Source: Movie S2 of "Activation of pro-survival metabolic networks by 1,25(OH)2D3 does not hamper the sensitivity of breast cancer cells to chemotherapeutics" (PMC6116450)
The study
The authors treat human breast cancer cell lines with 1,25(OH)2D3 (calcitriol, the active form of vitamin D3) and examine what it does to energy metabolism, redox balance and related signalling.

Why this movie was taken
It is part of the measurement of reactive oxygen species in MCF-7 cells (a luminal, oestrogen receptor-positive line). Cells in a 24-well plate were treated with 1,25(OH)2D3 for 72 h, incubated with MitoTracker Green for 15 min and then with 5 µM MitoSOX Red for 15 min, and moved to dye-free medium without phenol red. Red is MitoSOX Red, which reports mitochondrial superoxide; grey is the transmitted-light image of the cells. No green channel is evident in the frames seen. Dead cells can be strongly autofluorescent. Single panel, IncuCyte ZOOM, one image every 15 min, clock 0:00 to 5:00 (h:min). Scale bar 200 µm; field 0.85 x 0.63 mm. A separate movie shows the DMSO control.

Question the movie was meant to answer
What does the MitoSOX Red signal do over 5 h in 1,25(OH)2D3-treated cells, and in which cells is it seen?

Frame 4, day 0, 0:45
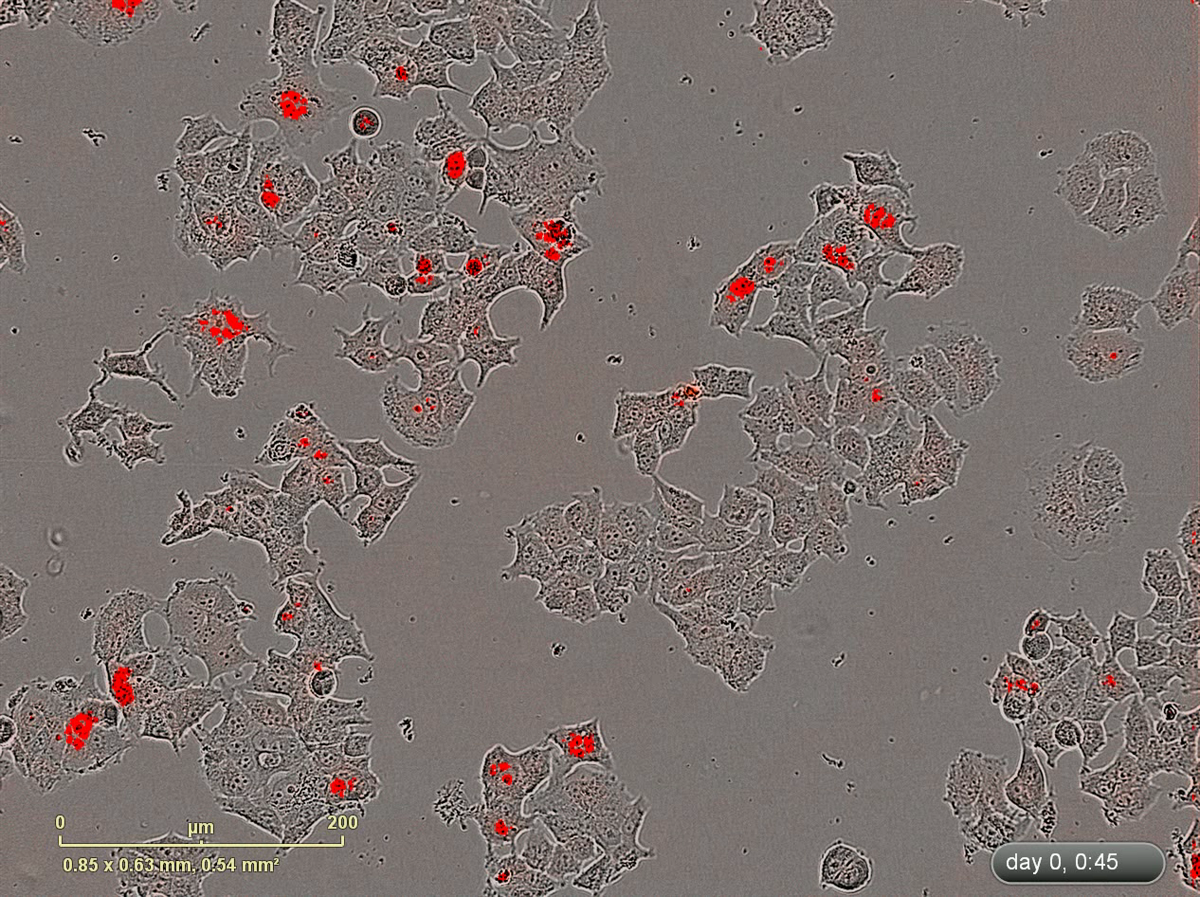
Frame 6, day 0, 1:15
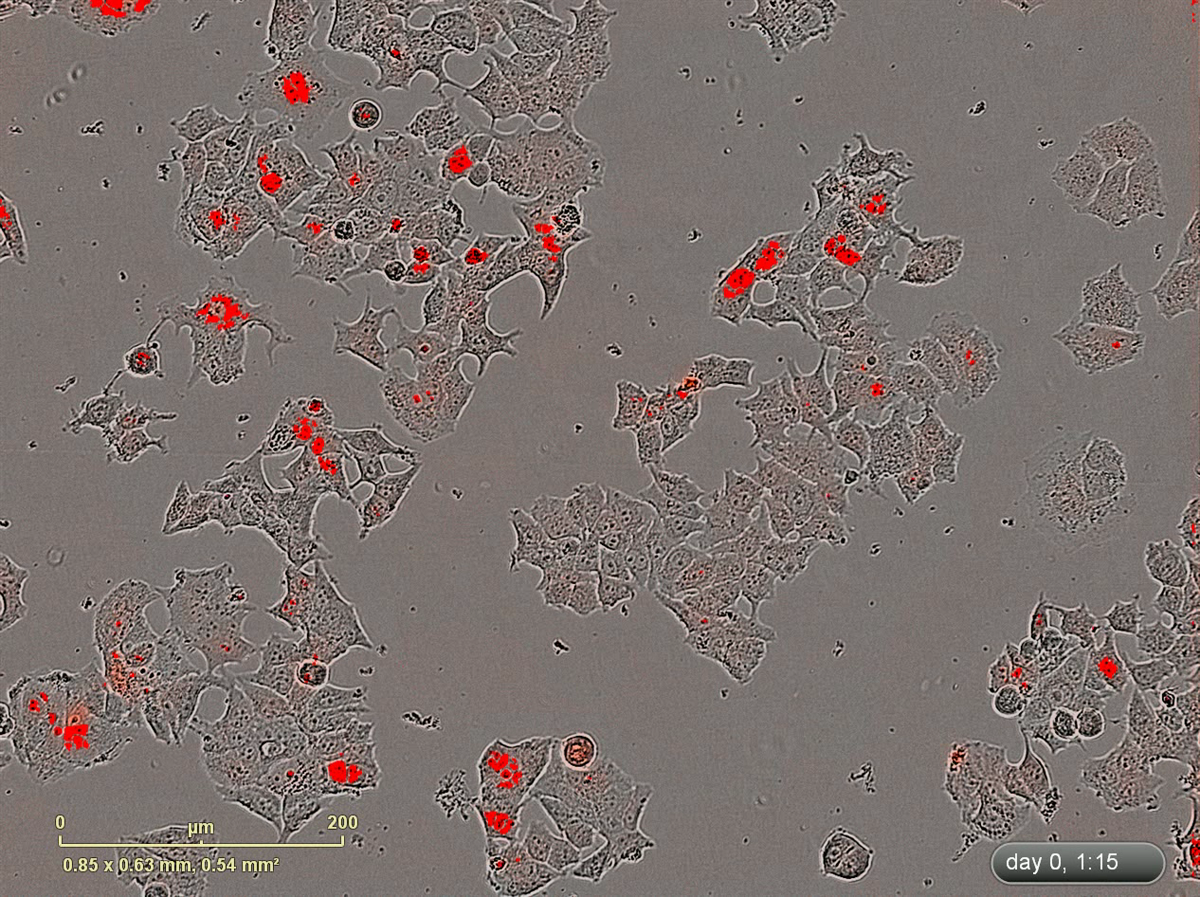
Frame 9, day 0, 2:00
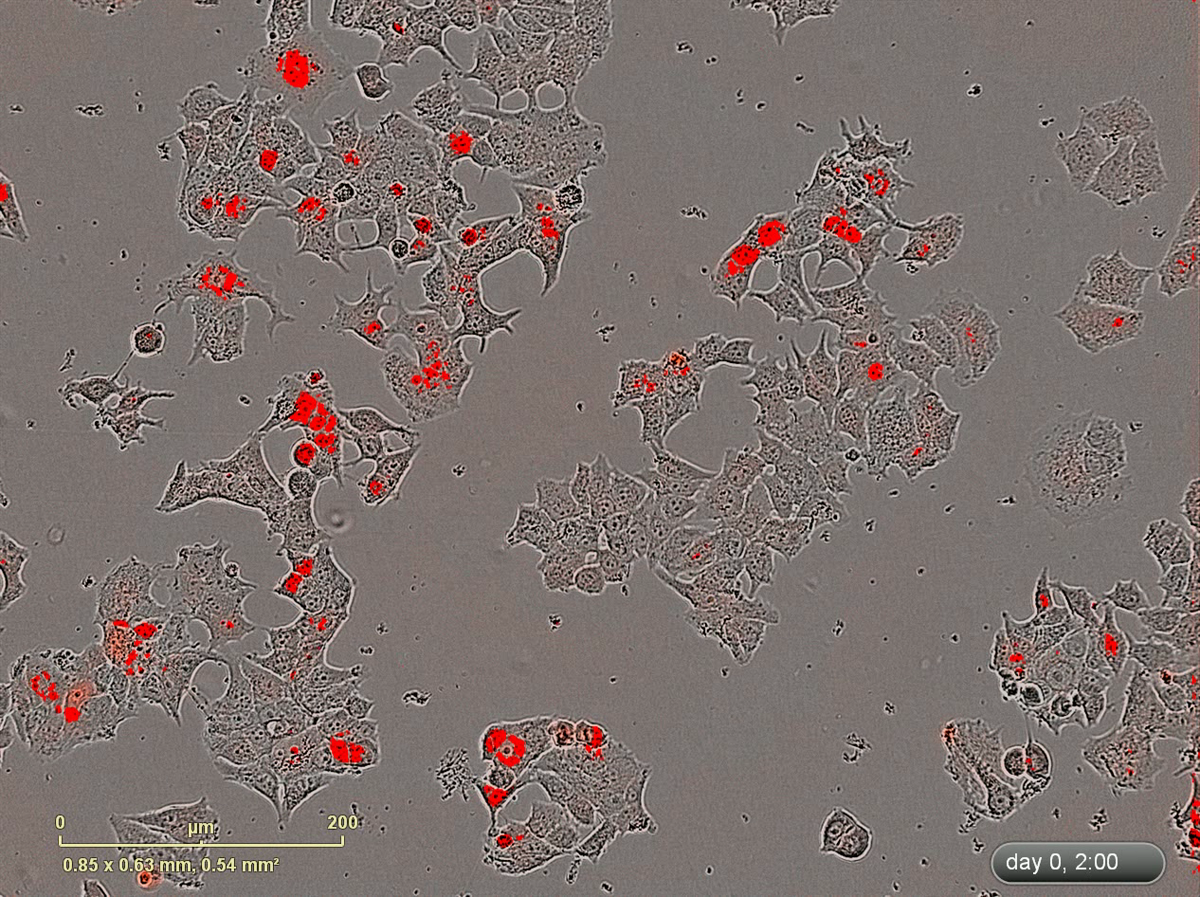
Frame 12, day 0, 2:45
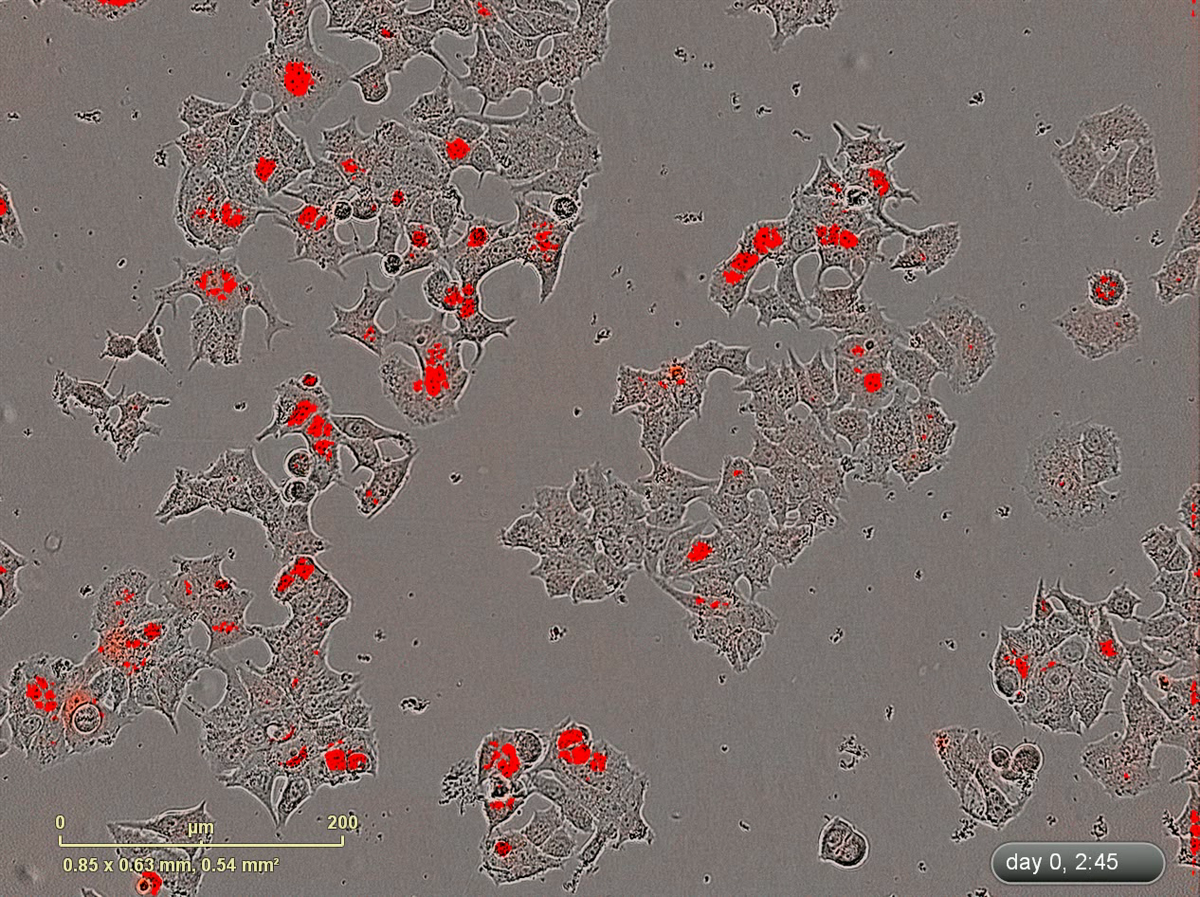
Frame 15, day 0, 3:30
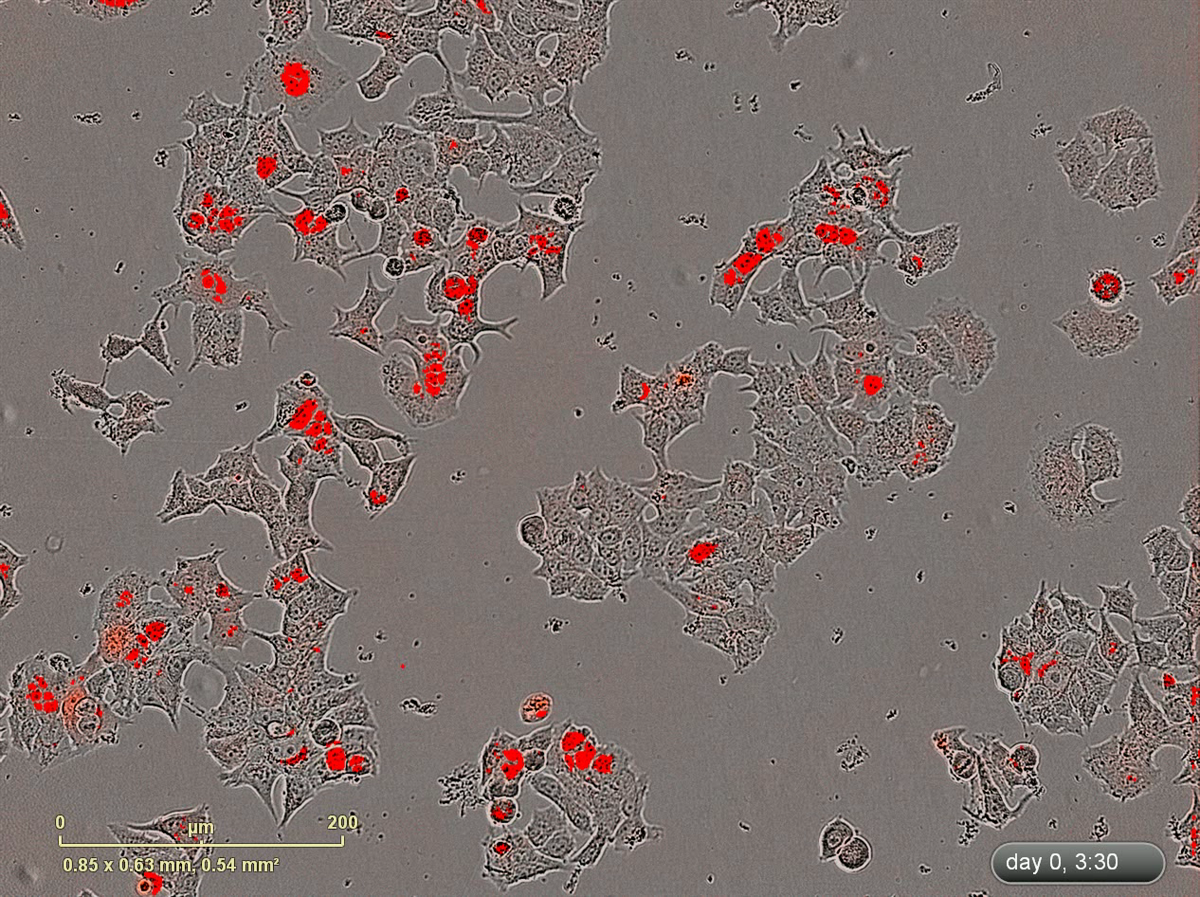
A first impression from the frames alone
Residual label in rounded, apparently mitotic cells lies near the cell centre, possibly on chromosomes. Frames: several rounded cells keep a small central patch of MitoSOX signal, sometimes as a short streak, while the rim is unlabelled; the first three later become two bodies. Established: mitochondria in mitosis are usually dispersed through the cytoplasm and largely excluded from the spindle, and oxidised MitoSOX binds DNA. Inference: what remains may be dye on condensed chromosomes, while mitochondrial signal is diluted below display threshold. If so, part of the signal scored as mitochondrial superoxide is nuclear. The central part of a sphere is also the thickest, which could give the same look.

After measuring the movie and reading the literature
Red in rounding cells: location remains unclear
A mitochondrial superoxide dye shows as a compact central patch in every labelled frame of only one of nine rounded cells, appears as cells round up and fades afterwards, and the movie cannot tell whether it lies on chromosomes or in mitochondria around them.

The question was whether MitoSOX Red in rounded MCF-7 cells lies on chromosomes. The movie cannot settle it: there is no DNA or mitochondrial channel, no z-stack, and the overlay jumps from faint to opaque.

The described pattern fits one cell. Cell A, above the upper-left island, holds a compact central patch at frames 4-7, with mean radius 0.13-0.39 of the cell radius against 0.53 for a rim-cut sphere, and divides by frame 8. It is the only one of nine labelled rounded cells that is so central in every labelled frame. The spiky cell divides but its patch is off-centre, and the other two named cells begin mostly filled. The label is not residual either: in all six labelled cells measured, three per movie, red rises as the cell rounds and falls later.

Evidence on location is mixed. Cell F has a poorly filled centre in four of five round frames, which would fit mitochondria round the spindle but also a chromosome ring seen end-on. Of ten dividing cells at cytokinesis, four carry no red. Among the six that do, red is mainly at the waist in two, both DMSO; F has more on one daughter than at the waist, and three are one-sided or crowded by neighbours. None shows two equally labelled daughters. Mitochondria are known to collect at the furrow (PMC3749163).

Against my first reading, a size-ranked look at flat treated cells finds about 11 of 20 labelled sites to be solid, nucleus-like discs and only one a clear ring around the nucleus, judged by eye. Since MitoSOX products bind DNA and can label nuclei (PMC6278870), the first reader's wider concern, that some scored signal is nuclear, is plausible though unproven. Cell A's streak crosses its later division axis at frame 5, but in one frame of four.

I favour mitochondrial or cytoplasmic dye made visible by rounding and a steep display, at about 55%. Chromosomal dye in at least one mitotic cell is about 30%. The rise on rounding is seen; its cause is inferred. Summed opacity grows 3-5 fold in F, so geometry alone is not shown.

The source passages and Fig. 3 report well-level intensity from a top-hat area mask, and do not discuss mitotic cells. Both the DNA binding and the mitochondrial placement are known. What would be new is MitoSOX on mitotic chromosomes, which needs a DNA marker and confocal stacks.

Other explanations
1. Dye on condensed chromosomes in at least one labelled mitotic cell: about 30%. For: A's patch; at frame 5 its streak (10 degrees) crosses the axis of the frame-8 daughters (94 degrees); solid nucleus-like discs in flat cells; MitoSOX products bind DNA (PMC6278870). Against: the streak is 42 px, aspect 1.9, and at frames 6-7 points to 143-145 degrees; A's daughters have no red, though thinner daughters may fall below display; waist red in DMSO 36 and 54. DMSO 25 shows a phase plate without red, but the cell is wholly unlabelled, so this is neutral.
2. Real mitotic superoxide rise: about 5%. For: 6 of 6 rise. Against: oxidised dye should not vanish in 15-30 min (inference). PMC13694716 lists a non-significant MitoSOX comparison that appears to be control G1/S against mitosis; group order inferred from the legend.
3. Autofluorescence or dying cells: about 10% as main cause. Against for A, B, F: they divide and the daughters spread. Possible for E and other round cells.
Rivals may coexist in different cells.

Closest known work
PMC6278870 (opened, passages), nearest: MitoSOX intercalates into DNA, gains 20-25 fold fluorescence and labels nuclei under strong oxidation. Same: the chemistry behind the first reader's idea and a possible source of nucleus-like discs. Differs: no mitotic cells in the passages read.
PMC3749163 (opened, passages): mitochondria surround the metaphase plate and gather at the cleavage furrow in HeLa and other lines. Same as waist red in DMSO 36 and 54. Differs: confocal, MitoTracker.
PMC13694716 (opened, passages): MitoSOX amount in G1/S and mitotic HeLa, not location.
PMC4538849 (not opened; abstract): mitochondria move to the daughter periphery.
Left as new only if shown with a DNA marker: MitoSOX on mitotic chromosomes in MCF-7. Checks found no such report in titles and abstracts; that is a limited search.

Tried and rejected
My first draft said bright flat cells leave the nucleus clear. It rested on hand-picked cells. A size-ranked set of patches shows mainly solid nucleus-like discs, so the claim is withdrawn. It also said red straddles the waist in F, and counted 23; corrected counts do not support that. A check used wrong daughter centres for several cells and is superseded by a check. The R channel was tried to see nuclei beneath the overlay, but it saturates. The first round-cell detector missed known cells and was dropped. F's hole orientation wanders and was not used. Round-cell counts (DMSO 231, treated 129 detections) make mitotic rounding an unlikely cause of the treatment difference, but these fragments include dead cells.

